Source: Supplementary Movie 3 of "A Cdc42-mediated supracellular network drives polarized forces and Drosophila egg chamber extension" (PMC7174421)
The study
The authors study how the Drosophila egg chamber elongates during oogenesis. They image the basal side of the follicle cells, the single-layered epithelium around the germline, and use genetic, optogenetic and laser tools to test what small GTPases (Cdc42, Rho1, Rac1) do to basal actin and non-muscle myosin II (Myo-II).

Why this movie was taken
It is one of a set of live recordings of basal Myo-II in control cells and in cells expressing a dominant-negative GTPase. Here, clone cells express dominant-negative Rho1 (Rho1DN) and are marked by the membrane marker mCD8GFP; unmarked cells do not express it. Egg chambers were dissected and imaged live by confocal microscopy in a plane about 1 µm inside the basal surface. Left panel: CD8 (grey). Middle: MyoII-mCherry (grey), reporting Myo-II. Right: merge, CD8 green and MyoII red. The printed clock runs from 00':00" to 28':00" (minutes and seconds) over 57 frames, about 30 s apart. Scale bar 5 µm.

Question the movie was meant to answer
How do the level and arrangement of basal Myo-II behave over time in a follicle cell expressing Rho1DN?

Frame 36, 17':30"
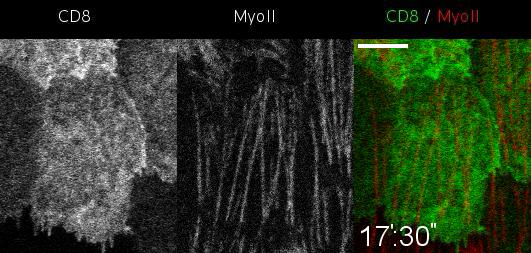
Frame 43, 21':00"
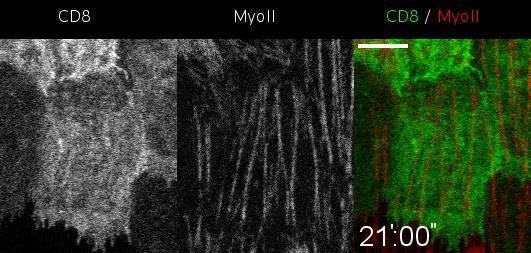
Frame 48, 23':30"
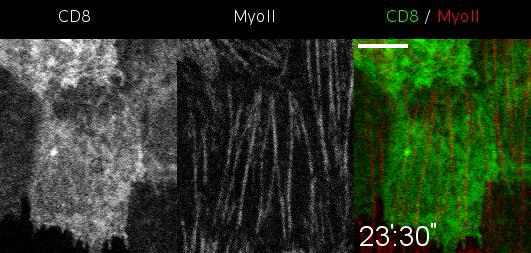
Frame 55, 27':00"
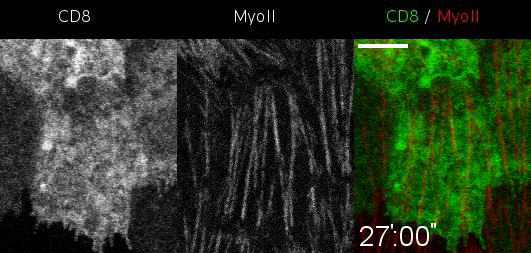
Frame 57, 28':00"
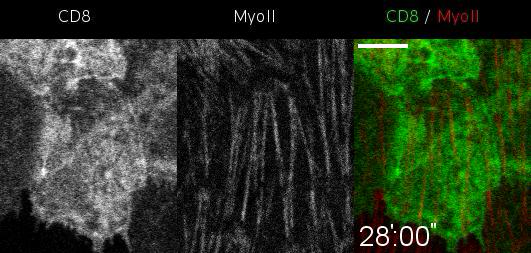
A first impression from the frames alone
The cell with the strongest clone marker gains dense but misoriented Myo-II, not the least Myo-II. The frames show this cell losing its early oblique bundle, then from about 15'-17' gathering dense, short, oblique and curved Myo-II fibres that lengthen by 23' and lie well off the axis of every other cell's fibres. If CD8 and Rho1DN share a driver, this cell should carry at least as much Rho1DN as the central cell, so a simple rule of more Rho1DN, less basal Myo-II does not hold here. Guess: strong Rho1 inhibition may disturb alignment to the tissue axis more than recruitment, or the cell may be recovering through another light-chain kinase. The other marked cells keep axis-aligned fibres, so the defect may appear only above a threshold. Part of the intensity gain may be a change in focus or in how much of the cell is in view.

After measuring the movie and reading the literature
Brightest marked cell rebuilds its fibres off-axis
In one fly egg chamber with patches of blocked Rho1, one cell, the one with the brightest marker, lost a tilted myosin bundle and filled with fibres tilted the other way; with a single cropped cell, neither stronger Rho1 blocking nor the cell's shape can be shown to be the cause.

What cannot be said comes first. No tool here can test whether more Rho1DN causes the tilt: there is one Rho1DN movie, one brightest cell, no tagged Rho1DN and no z-stack. The geometry account I prefer also failed to pass cleanly.

What is seen: in 1 of 1 brightest cell, a Myo-II bundle tilted about +60 degrees from the image vertical is present from frame 1, breaks up around frames 16-25, and is replaced by finer fibres of opposite tilt, about -30 degrees in the far corner and -50 to -60 facing the central cell. Both regions stay more than 20 degrees off the central cell's axis in 28 of 28 frames from frame 30; three neighbours do so in 0 of 28. The regions lie inside the bright CD8 outline during this time, except that 24-31% of the corner region falls outside it around frames 26-35.

The density claim is narrower. The corner roughly doubles its Myo-II, but the facing side, with the highest CD8, only matches the central cell (33 against 35), and the whole bright cell ties with the right-hand cell. Part of the rise is shared across cells (r about 0.78), so plane or general level contributes.

Dose: marker and Rho1DN share a driver, so the first reader's premise is fair. But the cell was tilted from the start, corner CD8 and Myo-II do not rise together over time (r=-0.27), and brightly marked Rho1DN cells in Supplementary Fig. 3e look roughly aligned.

Geometry: a dark gap beside the cell is later covered by bright membrane. Corner fibres first lie near the border with the central cell and later near the border with the dim left cell, which turned before the fibres did. Yet no single border is followed throughout (at best 8 of 12 blocks), the border with the central cell is crossed at 49-85 degrees later, and neighbours give a mixed match. I hold this reading at 38%.

The source paper already plots the defect. Supplementary Fig. 8e shows a minority of 47 Rho1DN clone cells far off the dorsal-ventral axis, against a narrow spread in 24 control clone cells, although the order parameter is not significant. A reviewer raised the point. Control movies also contain off-axis windows (24% and 15%). Re-orientation beside integrin-mutant clones is published (PMC7263567).

What remains new is the time course of one cell. The decisive experiment is fibre angle and Myo-II per cell against tagged Rho1DN, in z-stacks, with gap-bordering cells kept separate.

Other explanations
1) Rho1DN widens fibre angles in some cells, with no dose rule: about 28%. For: in Supp Fig 8e Rho1DN clone cells run from about 24 to 157 deg (47 cells; a minority of roughly 5-6 points are about 30 deg or more from DV) against about 75 to 103 for 24 control clone cells (read by eye); filopodia angle SD 24.29 vs 14.34; a reviewer argued it. Against: order parameter n.s. (p=0.6994, n=11 chambers); most Rho1DN cells are near DV. Compatible with the geometry reading.
2) Above a threshold of Rho1 inhibition, alignment fails while recruitment is spared (first reader): about 12%. Test needed: fibre angle against tagged Rho1DN over many cells; cannot be run. For: the brightest cell is the off-axis one (1 of 1). Against: it was off-axis from frame 1; CD8 is only about 1.2-1.3x the central cell; corner CD8 and MyoII over time r=-0.27; brightly marked Rho1DN cells in Supp Fig 3e look roughly axis-aligned.
3) Recovery through another light-chain kinase: about 5%. No readout; untested.
4) Change of focus, or fibres in another plane or an overlapping cell: about 12%. Test needed: z-stack; not available. For: shared intensity change (r 0.78), fibre contrast changing in several cells, CD8 interior CV varying 0.13-0.20. Against: the fibres persist inside the CD8 outline for 28 frames while neighbours keep their axis.
5) None of these: about 5%.

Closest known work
Nearest: PMC7174421 (source, opened) Supp Fig 8e: off-axis Rho1DN clone cells in a static plot. Same: genotype, tissue, defect. Left as new: one cell's change of tilt over time, n=1.
PMC7263567 (opened, passages): control cells re-orient stress fibres around integrin-mutant clones (80%, n=15) and spread anisotropically; free ECM space or stretching proposed. Differs in genotype and in which cell responds.
PMC5865161 (opened, passages): DN Rho Myo-II 0.19+/-0.09 of control, oscillations undetectable; no per-cell dose or angle in what was read.
PMC11001887 (opened, passages): Rho1DN in late cell expansion; reduced stress fibres in simulations; no per-cell angle found.
PMC3863415 (opened, passages): dissection damage can disorganise the follicle epithelium; a caution about the gap, whose origin is unknown.
PMC5399299 (opened): searched words returned only references. PMC4759631, PMC7961075: search openings only.

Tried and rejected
CD8-threshold segmentation was unstable (62-1869 px) and dropped. Whole-field cross-correlation shifts did not describe the visible movement and were dropped. My first border test used different borders and windows in different phases; the repeat with fixed ROIs in all blocks weakened the geometry reading, so its probability was lowered from 50% to 38%. CD8 against angle in controls: no consistent trend. CD8 against MyoII over time and across cells: no negative relation that is significant, and too few cells to exclude one.

